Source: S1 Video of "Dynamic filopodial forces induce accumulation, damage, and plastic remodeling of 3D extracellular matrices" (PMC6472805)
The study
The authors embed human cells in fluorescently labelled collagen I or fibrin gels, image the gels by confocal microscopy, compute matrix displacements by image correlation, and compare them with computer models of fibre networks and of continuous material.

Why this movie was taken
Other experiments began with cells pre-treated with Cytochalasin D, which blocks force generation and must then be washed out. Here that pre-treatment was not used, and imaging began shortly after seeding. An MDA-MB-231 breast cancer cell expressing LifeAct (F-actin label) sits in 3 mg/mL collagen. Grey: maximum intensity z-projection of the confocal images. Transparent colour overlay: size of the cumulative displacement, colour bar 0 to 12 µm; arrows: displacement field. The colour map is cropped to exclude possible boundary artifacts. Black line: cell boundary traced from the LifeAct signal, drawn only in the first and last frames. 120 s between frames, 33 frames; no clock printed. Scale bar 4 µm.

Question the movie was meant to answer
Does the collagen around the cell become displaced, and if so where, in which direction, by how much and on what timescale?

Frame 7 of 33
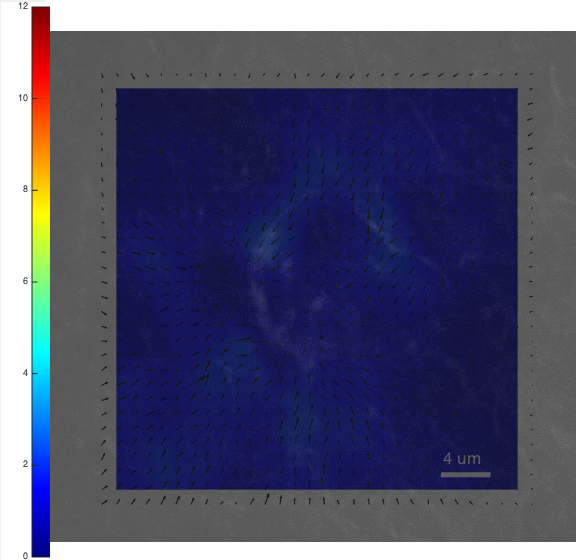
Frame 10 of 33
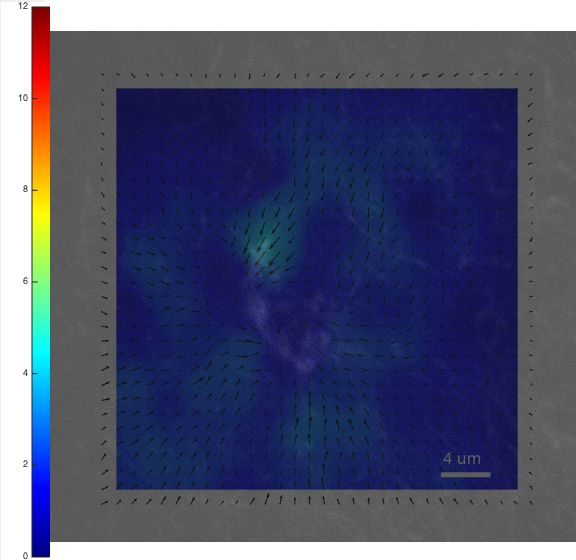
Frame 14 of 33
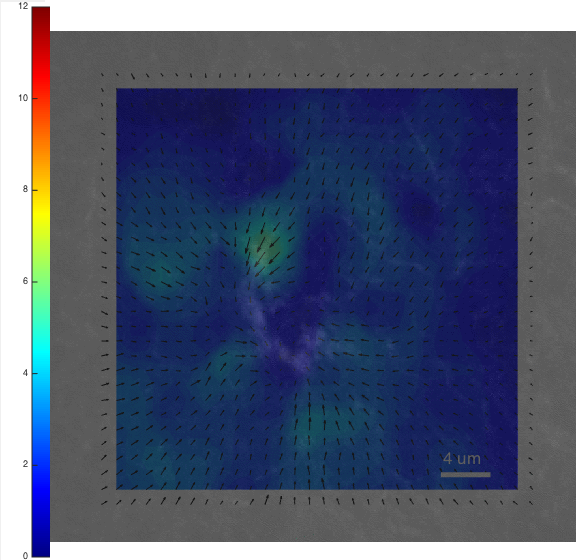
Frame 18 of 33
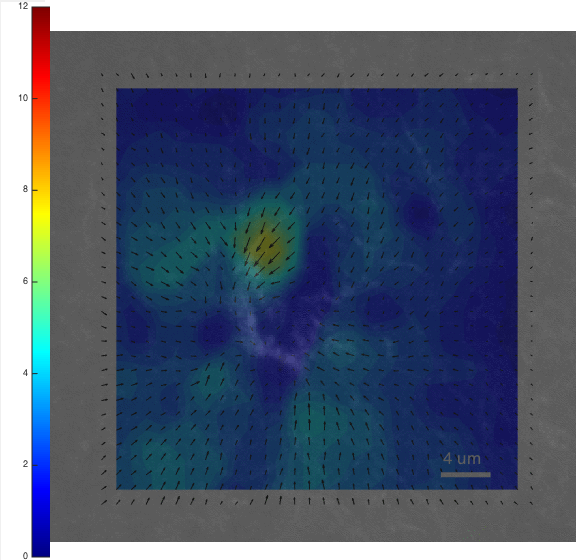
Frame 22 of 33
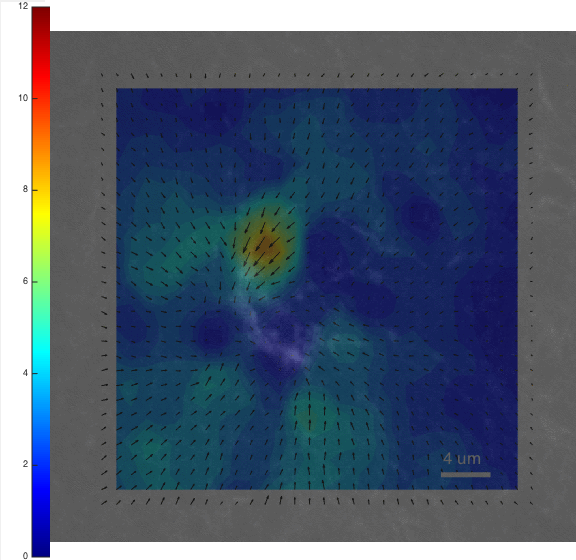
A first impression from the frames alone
On several sides collagen moves more some micrometres away from the cell than right beside it. Seen: below, lower left and left, the displacement maxima sit as separate patches a few micrometres from the cell, with lower values between patch and cell. Established: around a simple contracting body in a continuous material, displacement falls with distance. Inference: thin protrusions missed by the traced outline may grip fibres at a distance and reel them in at discrete sites; gel near the cell may have jammed after compaction; or stiff fibres may link distant gel directly to the cell. Correlation failing in dense collagen near the cell would look similar, but the patch below is visible by frames 7-8, before the nearby collagen is very dense.

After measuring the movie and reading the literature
Off-cell displacement patches: real in map, cause untested
Around one cell the colour map shows persistent collagen displacement peaks a few micrometres out on three sides, but fibres could be followed below the cell only, and there just outward from the patch, so whether gel right beside the cell truly moved less, and why, remains untested.

The decisive test, following gel between the cell and a displacement patch, could not be done on any of the three sides. What follows is narrower.

A cell shrinking inside a simple elastic gel should drag nearby gel most. The first reader saw maxima some micrometres away. I turned the colour map back into micrometres. In this one cell the patches are there: below it in 6 of 6 frames analysed, lower left in 5, left in 4. Yet smaller peaks occur on other sides too, the largest maximum is at the cell edge, and averaged over all directions the map decays with distance through frame 20.

Below the cell two fibres could be followed. The inner one starts just outside the patch, crosses it and stops near the collagen cap after 3.75 µm; the one behind it moves 1.33 µm, though the map shows about 4 µm there. So the map overstates motion on the patch's outer side. Feature tracks say the same below, agree in size with the map upper right, and show no rank agreement overall; on the right, farther features moved slightly more than nearer ones. None of this shows whether gel right beside the cell moved less.

The cell's lower edge moved slightly outward, not inward, while collagen piled up. I infer hauling onto an edge that stays put: gel at the edge has little room to move, gel a few micrometres out has more, and gel farther out moves less. A reconstruction from the two tracks reproduces the patch's position, but I assumed a stationary edge, so its low value there is built in, and its peak is too small by a third or more. I rate this about 50%. Correlation error as the main cause (25%) is serious, since my own whole-field correlation agrees poorly with the map, though it is itself weak. Protrusions gripping at a distance (15%) remain possible; this movie shows no actin.

One cell in a second movie has a weak off-edge peak in late frames only. The paper proposes filopodial hauling and plots an averaged steady decay; the passages read do not mention patches, and Figs 4-6 were not opened. The nearest paper opened, on the same cell line in collagen, already reports strong fluctuations around an average decay. What is left is a small, time-resolved example and a caution about reading this map literally.

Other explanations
1. Correlation or accumulation error as the main cause (about 25%; as a contributor about 60%). For: the map exceeds tracked motion 2-3 fold at the outer fibre; my whole-field correlation agrees poorly with the map (rank 0.11-0.27) and does not reproduce the lower patch well; 23 tracks show no rank agreement. Against: the lower patch lasts 6 of 6 frames; an upper-left maximum appears in both fields; my own correlation is limited by printed arrows, weak texture and apparent drift of about 1 µm that margins do not settle.
2. Longer thin protrusions gripping fibres at a distance (about 15%). For: S3 and Fig 3e show protrusions; the inner fibre, starting about 6 µm below the first outline, moves largely independently of the one behind it, as a gripped fibre would. Against: nothing specific; no LifeAct in this movie, so untested. It overlaps with the best explanation.
3. Jammed compacted gel near the cell (about 5% as sole cause). For: the inner fibre stops near the cap by frame 20. Against: low near-cell values exist at frame 8.
4. Stiff fibres linking distant gel to the cell (about 5%). Against, below only: the two fibres separate instead of moving together.
Out-of-plane motion lost in the projection is not excluded for any of these.

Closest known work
Nearest: PMC4909212 (passages opened): MDA-MB-231 in collagen, average deformation decays at large distance with significant fluctuations, attributed to gel heterogeneity, cell shape and uneven adhesion. Same cell line and gel type; what is left is only the time-resolved off-cell patches in one cell and two fibre tracks.
PMC6472805 (source, passages opened): same movie, hauling mechanism; plots an averaged decay.
PMC9098560 (passages opened): bladder cancer cells in collagen; displacement falls with distance near actin-rich regions but not beside other regions; different cells.
PMC3382645 (passages opened): smooth muscle cells haul up collagen and compact it 100-200 µm away; far larger scale.
Seen only as search openings: PMC11244807, PMC10541346.

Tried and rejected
Corrected on review: my first draft said that gel between patch and cell moved more, not less. The tracks do not show this; both fibres start at or outside the patch. A ridge started at y 320 moved little (315 to about 311 over frames 2-8) but then jumped to the inner fibre, so it is not usable; if real it would favour the first reader.
Whole-field correlation: inconclusive. Margin drift: inconsistent between margins. Automatic tracking: no tracks survived in the left or lower-left patches. Lower-left kymograph: a streak moves inward until about frame 12 and is lost.

